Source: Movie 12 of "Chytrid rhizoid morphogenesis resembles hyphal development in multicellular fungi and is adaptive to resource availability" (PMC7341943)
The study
The authors film living cells of the unicellular aquatic chytrid fungus Rhizoclosmatium globosum (strain JEL800) by confocal microscopy. They trace the rhizoids, the threadlike, anucleate structures that anchor and feed the cell, and measure their form under different conditions, including different carbon supplies.

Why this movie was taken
It belongs to the part on growth on particulate organic matter. Chitin microbeads were suspended in otherwise carbon-free medium as experimental particles. No genetic change or drug is mentioned. In the paper's live confocal imaging, plasma membranes are labelled with the dye FM 1-43; the movie's own caption does not name the stain. One greyscale 3D rendering is shown inside a wireframe box, with x, y and z axes at lower left. The large sphere is presumably a chitin microbead, though it is not labelled. The printed clock runs from 01:00 to 43:30, read here as hours:minutes, about 30 min per frame (86 frames). No scale bar is visible in the frames supplied.

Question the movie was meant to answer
How does the rhizoid system develop over time on a chitin particle, and where does it lie relative to the particle?

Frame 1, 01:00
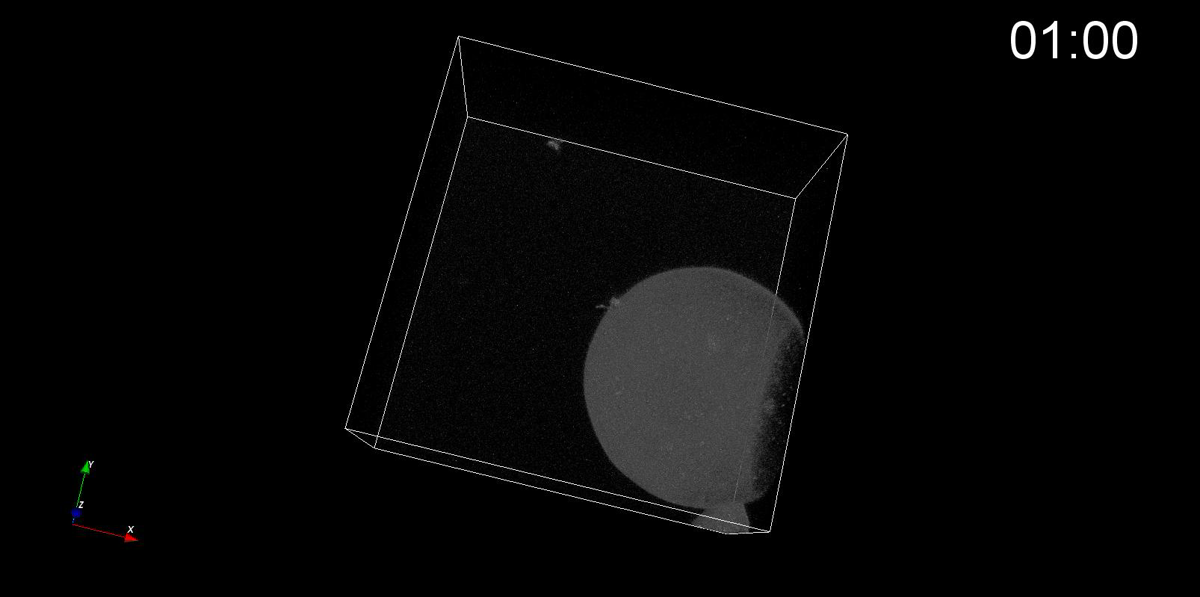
Rhizoclosmatium globosum begins life as a wall-less zoospore that swims with a single flagellum, then settles, encysts and sends out a germ tube that branches into rhizoids. In chytrids generally, the cell body then enlarges into a sporangium holding the nuclei, while the anucleate rhizoids anchor it, secrete digestive enzymes and absorb the products. Here the medium has no other carbon, so beyond its stored reserves the cell has to feed by breaking chitin down into soluble sugars, probably with secreted chitinases. The particle is therefore both foothold and food, and the experiment asks whether rhizoids spread over it, enter it or search the water around it.

At one hour the system looks barely colonised. The presumed chitin bead is smooth-edged and evenly bright, with no branching threads on or inside it; that glow could be bound dye or the chitin's own fluorescence, and could hide very fine rhizoids. A tiny bright body sits on its rim, the best candidate for a newly settled cell. A short thread beside it points away from the bead and could be an early rhizoid, a flagellum not yet resorbed, or debris. A second speck lies far off in open medium, apparently without contact with chitin. Only growth will show which of these are living cells.

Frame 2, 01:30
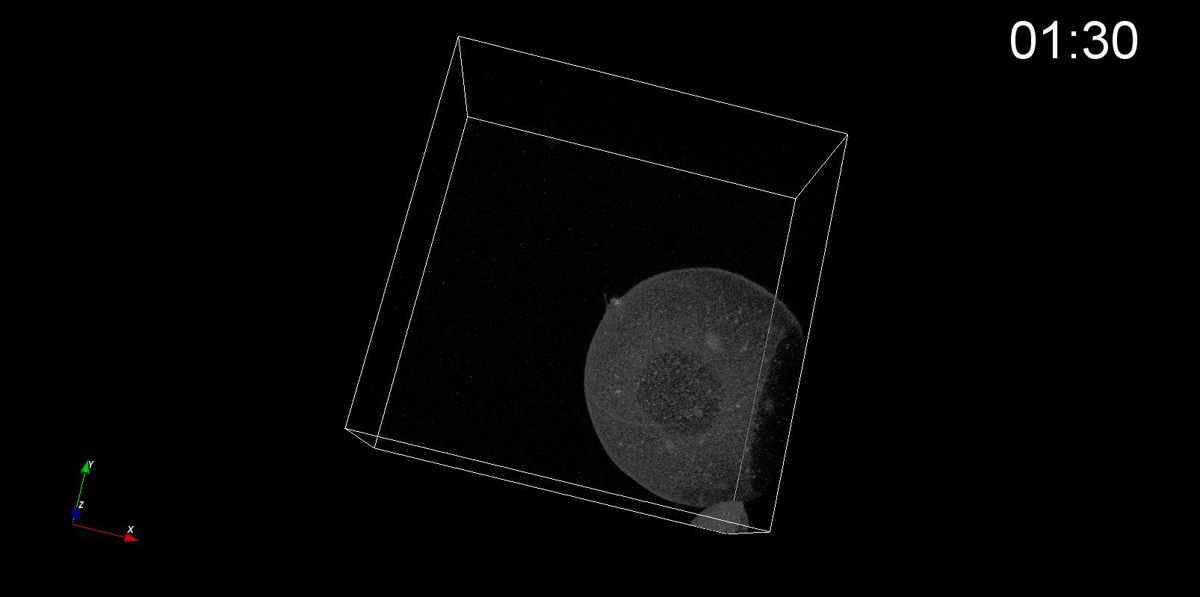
The likely founder cell has stayed attached to the chitin without visibly growing: the bright body sits at the same point on the bead's rim, about the same size half an hour later. Holding its place fits an encysted cell better than a swimming zoospore, though inert debris could stick there too. The thread beside it now points in a different direction, along a steeper line away from the bead. The swing does not decide what it is: a flagellum not yet lost, debris, or a thin germ tube fixed only at its base could all be turned by moving water. In this species the settled zoospore loses its flagellum and starts a germ tube at about this age (PMC8887899), so either a last flagellum or a first rhizoid would fit the hour. The distant speck is no longer visible, so it was probably unattached and drifted or swam away.

The bead shows no branching threads. Its dimming and dark central disc are probably changes in signal or rendering rather than digestion, since the surroundings dim too and the disc lies far from the cell. If this cell is alive, it is probably still running on zoospore reserves.

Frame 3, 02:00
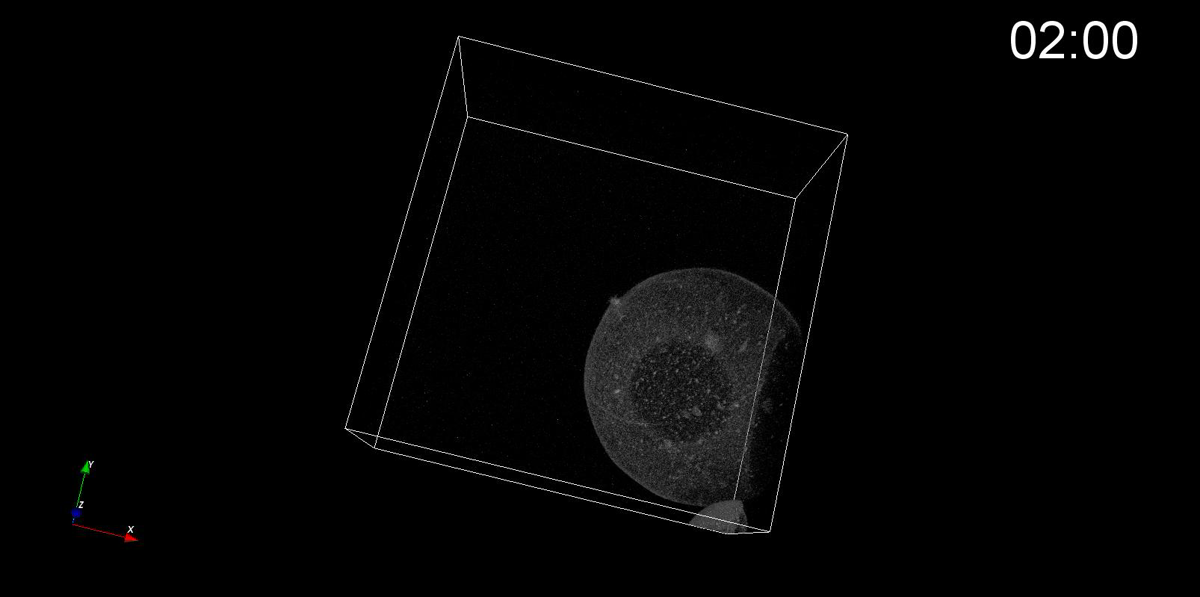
The founder cell stays fixed to the chitin and may be starting to germinate. The bright body holds its place on the bead's rim for a third frame, little changed in size, while the thread that pointed into the water is gone. In the same half hour a very faint short line, of roughly the same length, appears running from the body inward over or into the bead. Two readings fit. The outer thread may have been a flagellum that was resorbed or shed while a first germ tube formed; or it may itself have been a young germ tube that came to lie against the chitin. The line is close to the noise and needs to persist and lengthen.

The bead dims again and its dark disc widens, still away from the cell and with the outer outline unchanged. One barely grown cell could hardly digest that much chitin, so fading signal or rendering remains likelier, and the dimmer background probably makes the internal specks stand out.

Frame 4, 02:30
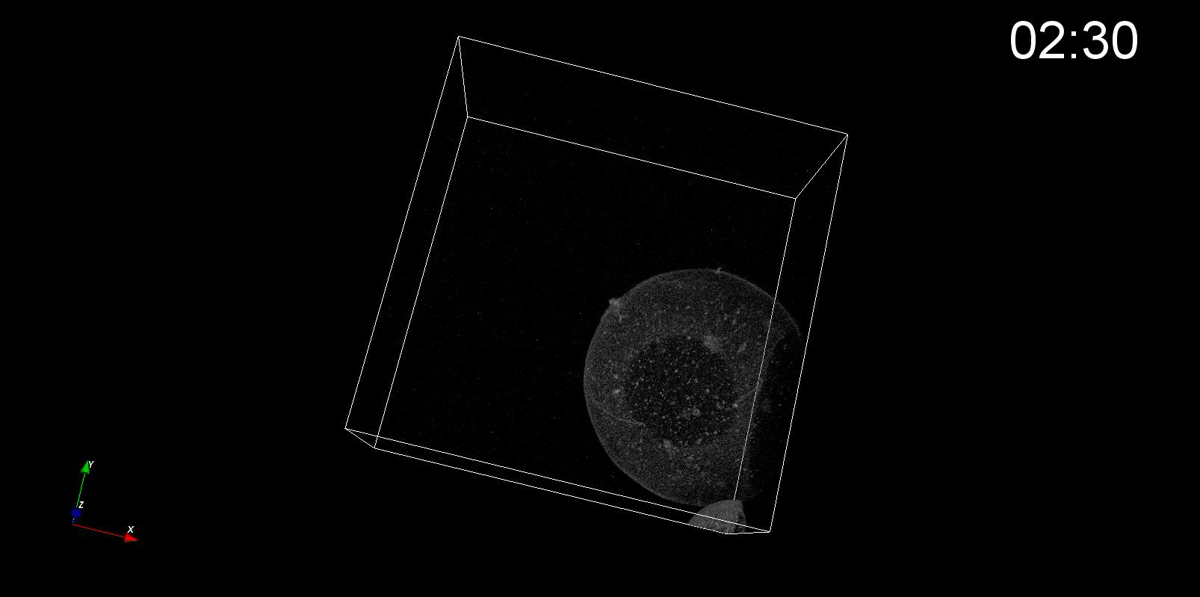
The founder cell now looks to be germinating: the faint line running inward from it has persisted and become clearer and slightly longer, with a hint of a fork at its far end. A structure that stays rooted at the cell while its tip advances is what a young rhizoid should look like, so the germ-tube reading gains ground. It heads over or into the chitin rather than into open water; this projection cannot tell which. The cell body has barely enlarged, so early growth is probably going into the rhizoid, paid for by zoospore reserves.

A small forked speck has appeared on another part of the rim, perhaps a second settler or debris. Two thin lines also show elsewhere on the bead, one already faintly present at 02:00. Neither visibly joins the founder, so they could be rhizoids from unseen cells or creases in the chitin exposed as the bead's signal keeps fading.

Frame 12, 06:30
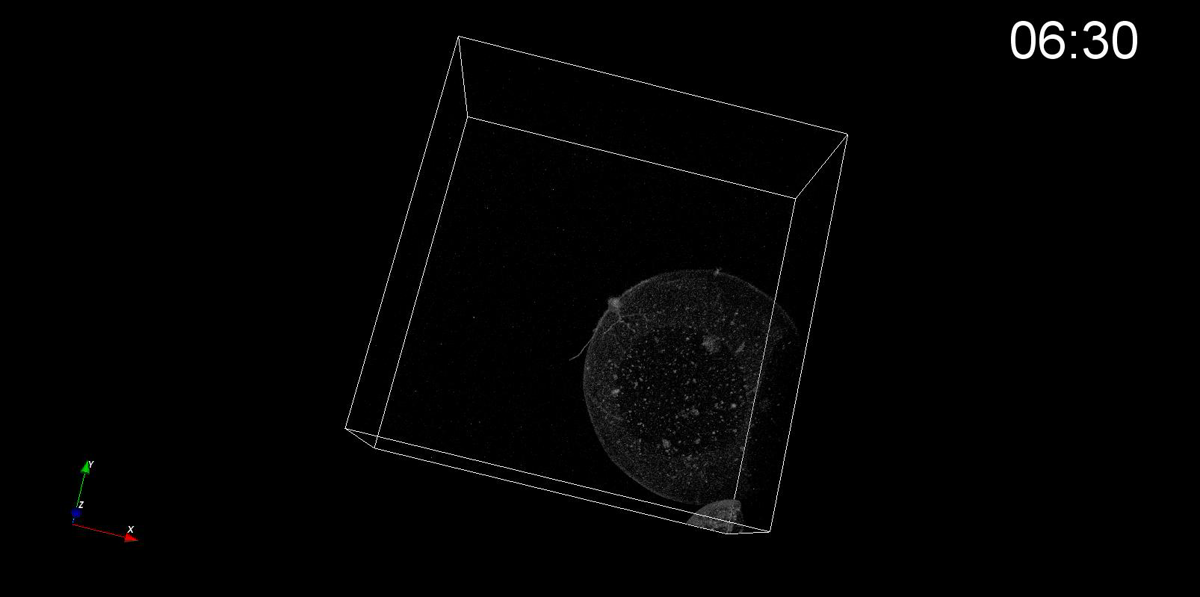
The founder is now clearly a living, germinated cell building a branched rhizoid system. The inward thread has lengthened and divided into several fine branches over or within the near part of the bead, with the branching plainest from about 05:00. By 04:00 the cell also has a second rhizoid that leaves the bead's edge. It reaches about 0.3 of a bead diameter from the cell by 06:30, rather less than half of that clear of the bead. Its base stays put and it keeps lengthening, but the thread is flexible: it swings in against the rim at about 05:00 and is out in the water again by 06:00. The picture of growth only toward the chitin no longer holds.

The outer rhizoid is smooth and unbranched. In filamentous fungi, hyphae often branch densely on food and run straight across poor ground, and cells of this species reconstructed without carbon carry longer, less branched rhizoids at 7 h than fed ones, so this cell may be dividing its effort between feeding and searching. Both rhizoids probably grow by delivering membrane and wall material to their tips. The body has swollen only slightly, so most visible growth is still going into rhizoids.

The other rim speck and the separate thin line show no comparable growth, which favours debris or bead texture.

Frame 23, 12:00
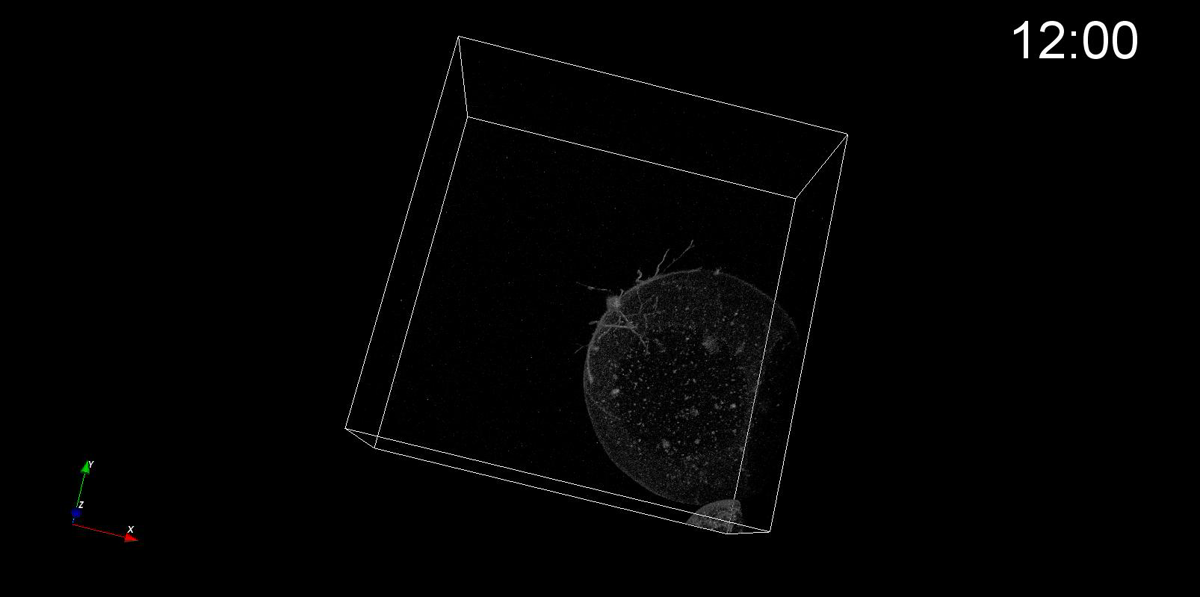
The founder is expanding from a few threads into a multi-branched rhizoid network that follows the chitin surface and also reaches into the water. Its inward branches lengthen, thicken and fork again, while another rhizoid creeps along the bead's rim. From about 10:00 that rhizoid sprouts side branches, which by 12:00 extend well into the medium, and a separate thin thread leaves near the cell body.

The first outer rhizoid stayed unbranched until about 07:30, then branched. Between 09:00 and 11:00 it bent inward as a whole and came to lie along the bead's edge. The cell body did not move meanwhile, so the rhizoid itself was carried or drawn in, probably by water movement followed by adhesion to the chitin. Branching off the bead blurs the proposed split between feeding and searching.

The cell body swells only modestly, by about a fifth in width since 06:30. Growth so far does not prove that chitin is being used: cells of this species kept without carbon also build a branched network within a day, presumably from zoospore reserves. The bead's outline shows no erosion, and surface growth cannot yet be told from penetration.

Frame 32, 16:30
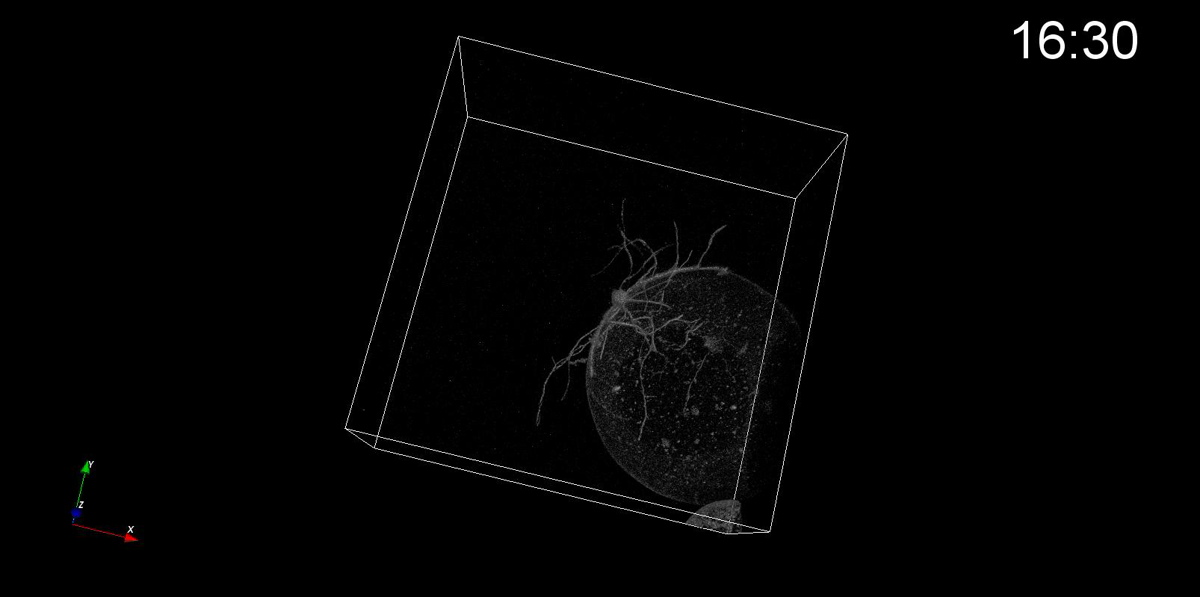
The founder has entered a phase of fast network growth, building rhizoids on the chitin and in the water at once. Until about 14:00 most visible gain is in the free rhizoids. After that the bead-associated branches surge, forking repeatedly and sending long, sparsely branched threads more than halfway across the bead. One of these, a second inner rhizoid lying farther from the cell, first shows at about 15:00 and lengthens steadily. Rhizoids near the cell also thicken, probably as trunk routes carrying material to many tips and sugars back.

Free rhizoids keep changing angle from frame to frame while the cell is still, so they are probably flexible threads swayed by the water. From about 14:30 the cell also creeps along the rim, by a little under half its own width, while specks in the middle of the bead hardly move. It may be sliding as its rhizoids pull or thicken, or the bead may be starting to roll. Bead-associated branches mostly hold their course as they lengthen, suggesting that chitin grips or encloses them, though the projection still cannot separate surface from interior.

The body enlarges only slightly, so visible investment is in absorptive surface before sporangium growth. The heavy branching on the chitin is what feeding should produce, but cells without carbon also extend rhizoids through the first day, so growth alone is not proof. The bead's outline remains intact.

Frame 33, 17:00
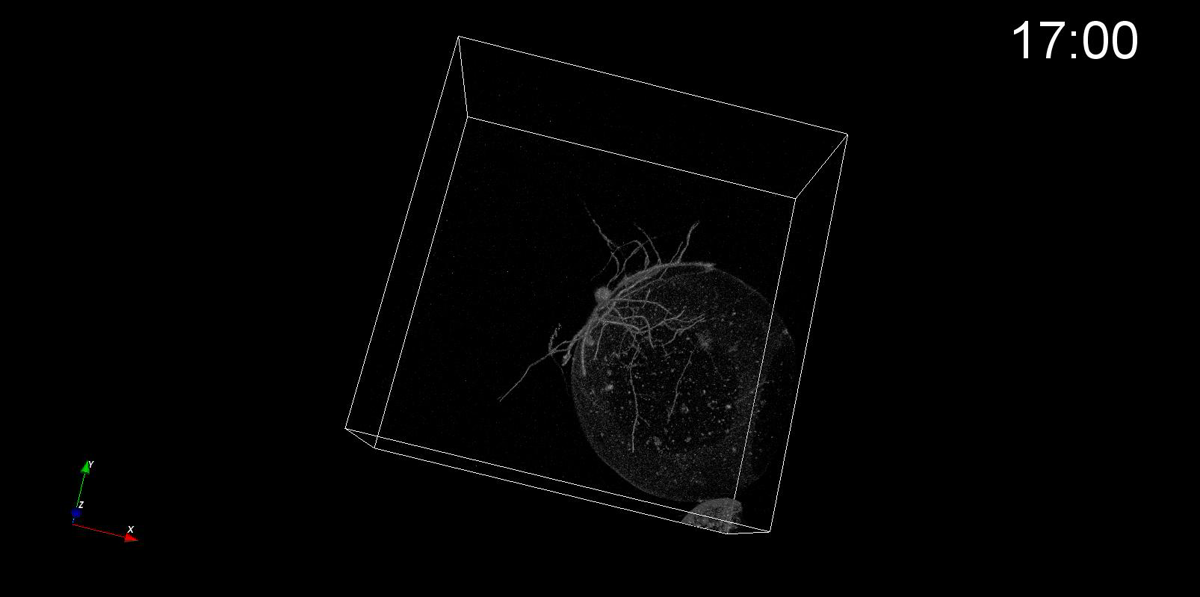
The cell is now anchored well enough to move with its food. The bead, the cell body and the rhizoids attached to it have shifted together, and different parts of the bead moved by different amounts, so the particle probably also rolled slightly. The trunk rhizoids stay joined to the cell and pressed to the chitin, the foothold role expected of rhizoids. The cell's creep along the rim just before this may have been the start of the same roll, and movement of the bead may cause some of the free rhizoids' swinging. One free rhizoid now points straighter away from the bead, and the beaded look of another is probably motion during the scan rather than breakage.

The bead-associated network looks denser near the cell, and a side branch on the longest thread has lengthened, though a changed viewing angle could exaggerate the gain. The second inner rhizoid is also longer. It is a growing structure that appeared only about two hours ago, not the faint line seen on the bead in the first hours, which never lengthened. The body has not clearly enlarged.

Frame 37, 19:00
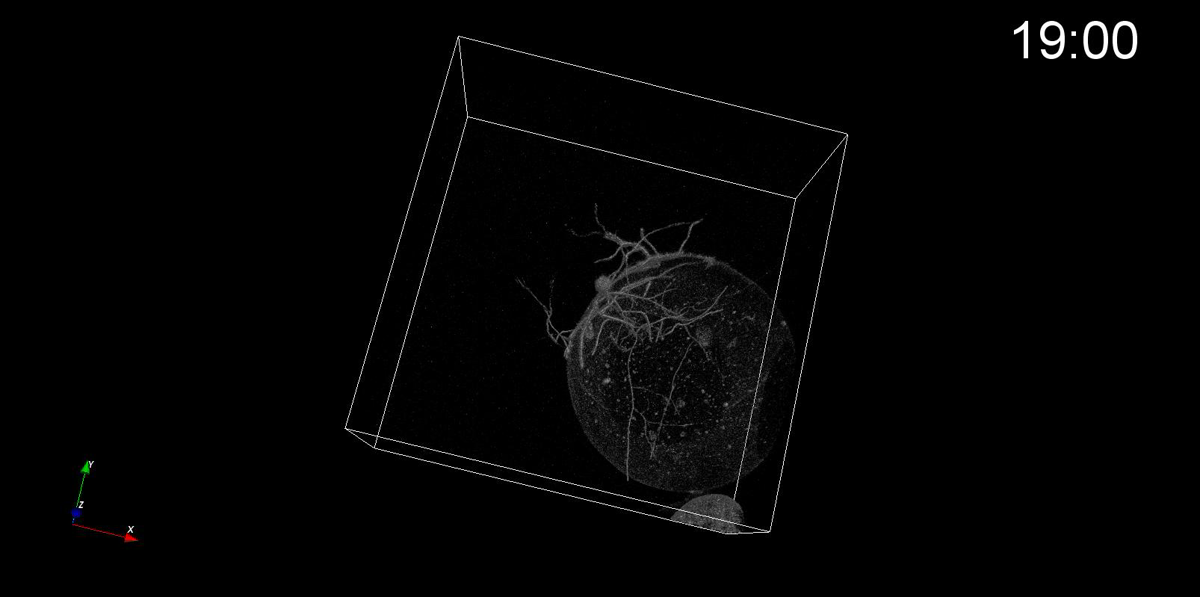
The cell is pushing its feeding network farther across the chitin while filling in territory it has already reached. The longest bead-associated rhizoid advances steadily, by roughly a tenth of a bead diameter in two hours, and now nears the far rim. Its side branches lengthen too, one reaching the second inner rhizoid by about 18:00 and another spanning the gap by 19:00. These crossings could be overlap at different depths and need not mean fusion. New forks also crowd the zone near the cell, probably adding surface for secreting enzymes and absorbing sugars.

The second inner rhizoid lengthens and branches, and its upper end now appears to meet the founder's branches, so it probably belongs to the same cell rather than to an unseen second one.

The free rhizoid beyond the rim swings through a wide arc about a steady base while the bead barely moves, restoring water motion or flexing as the likelier cause. The cell body and bead outline scarcely change, so visible investment still goes mainly into rhizoids.

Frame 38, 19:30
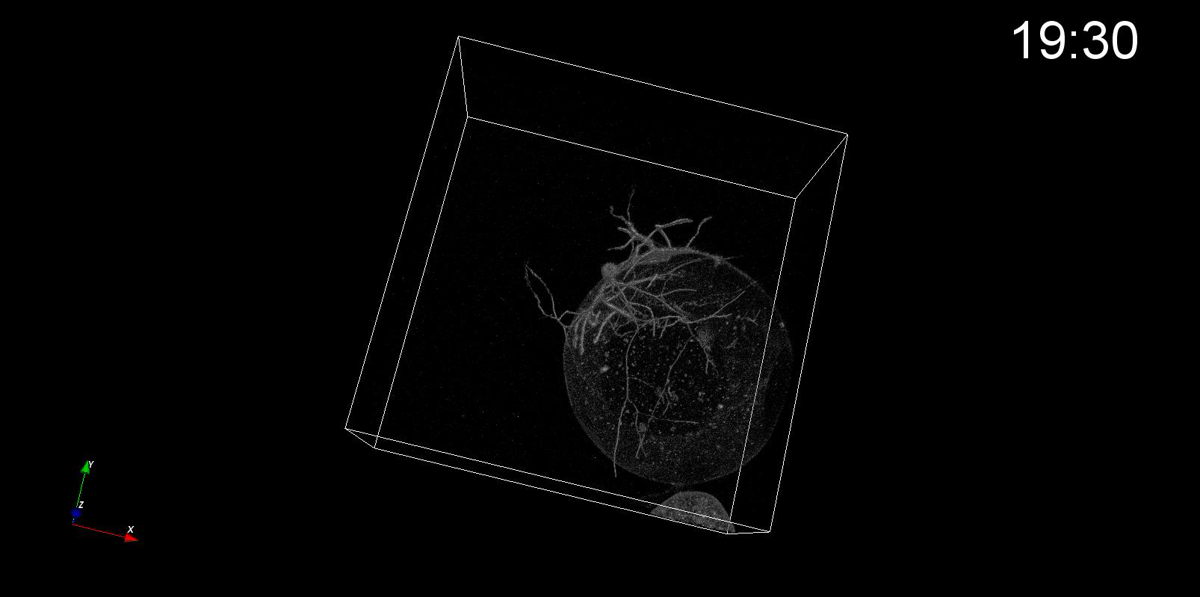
The chitin particle has turned, carrying its colonist with it. The cell body, the bead-associated rhizoids and the specks in or on the bead shift together, as if rotating by a few degrees. The branches therefore hold their places on the chitin: the network is gripping or embedded, though rigid turning alone cannot say which. A neighbouring particle also shifts, so moving medium or jostling is a likelier cause than the rhizoids pulling.

Growth continues at a similar modest pace. The longest rhizoid's tip lies slightly farther from the cell body, a side rhizoid near the rounded patch within the bead ends in a clearer, longer fork, and a thin thread now reaches past the rim. Some gains may come from the new viewing angle.

The free rhizoids change shape more than the bead's turn explains, fitting flexible threads in water. Two branches now meet at their tips in a loop, probably overlap rather than fusion. The cell body is little changed.

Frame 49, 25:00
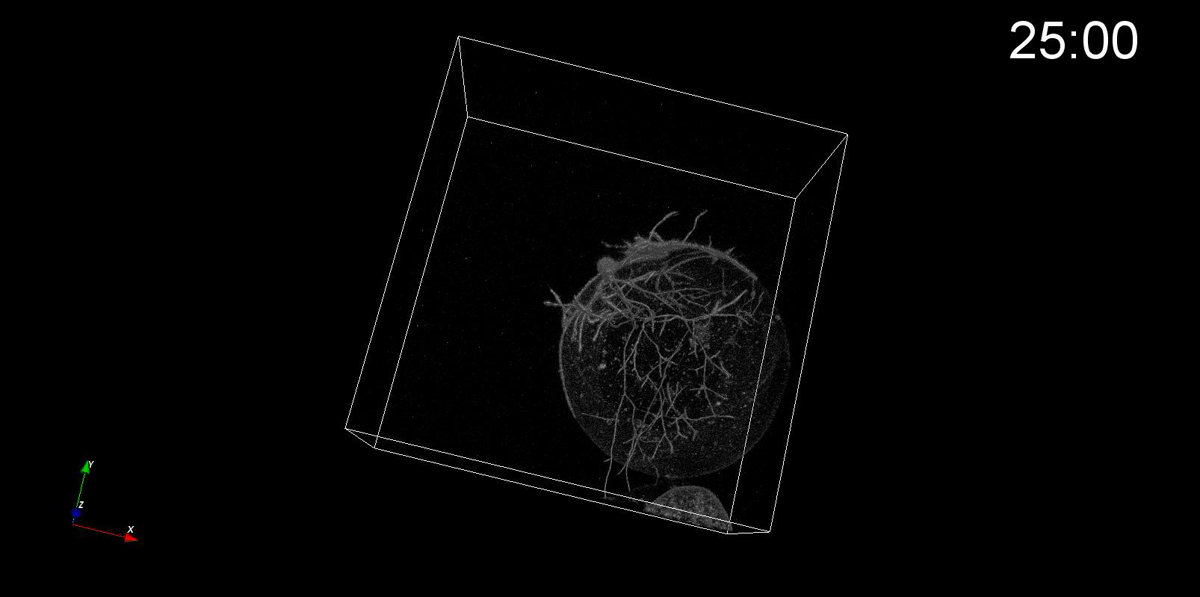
The cell is shifting from reaching across its food to densely occupying it. Through about 21:30 long threads mainly lengthen; from 22:00 the far half of the bead fills with short, repeatedly forked side branches, building a bushy network by 25:00. Each new tip probably adds surface for releasing chitinases and taking up sugars, while the older rhizoids serve as trunks. Such branching far from the cell body fits a well-fed network, though surface and interior remain unresolved.

Free rhizoids are being lost from the water. The long curved one is still out at 22:00 but only short stubs remain at 22:30, just as a thick line appears along the adjoining rim. It probably swung down and stuck to the chitin, as the first outer rhizoid seemed to earlier, though breakage is possible. Much of the free tuft on the cell's other side sinks out of the water by 24:00, as the patch of rhizoids on the rim beneath it becomes denser, and the line farther along that rim thickens by 24:30. A few threads still pass the far rim near the neighbouring particle, without clear contact.

The cell body has begun to widen, by nearly a fifth since 19:30, so sporangium growth has started, though it is far outpaced by the network.

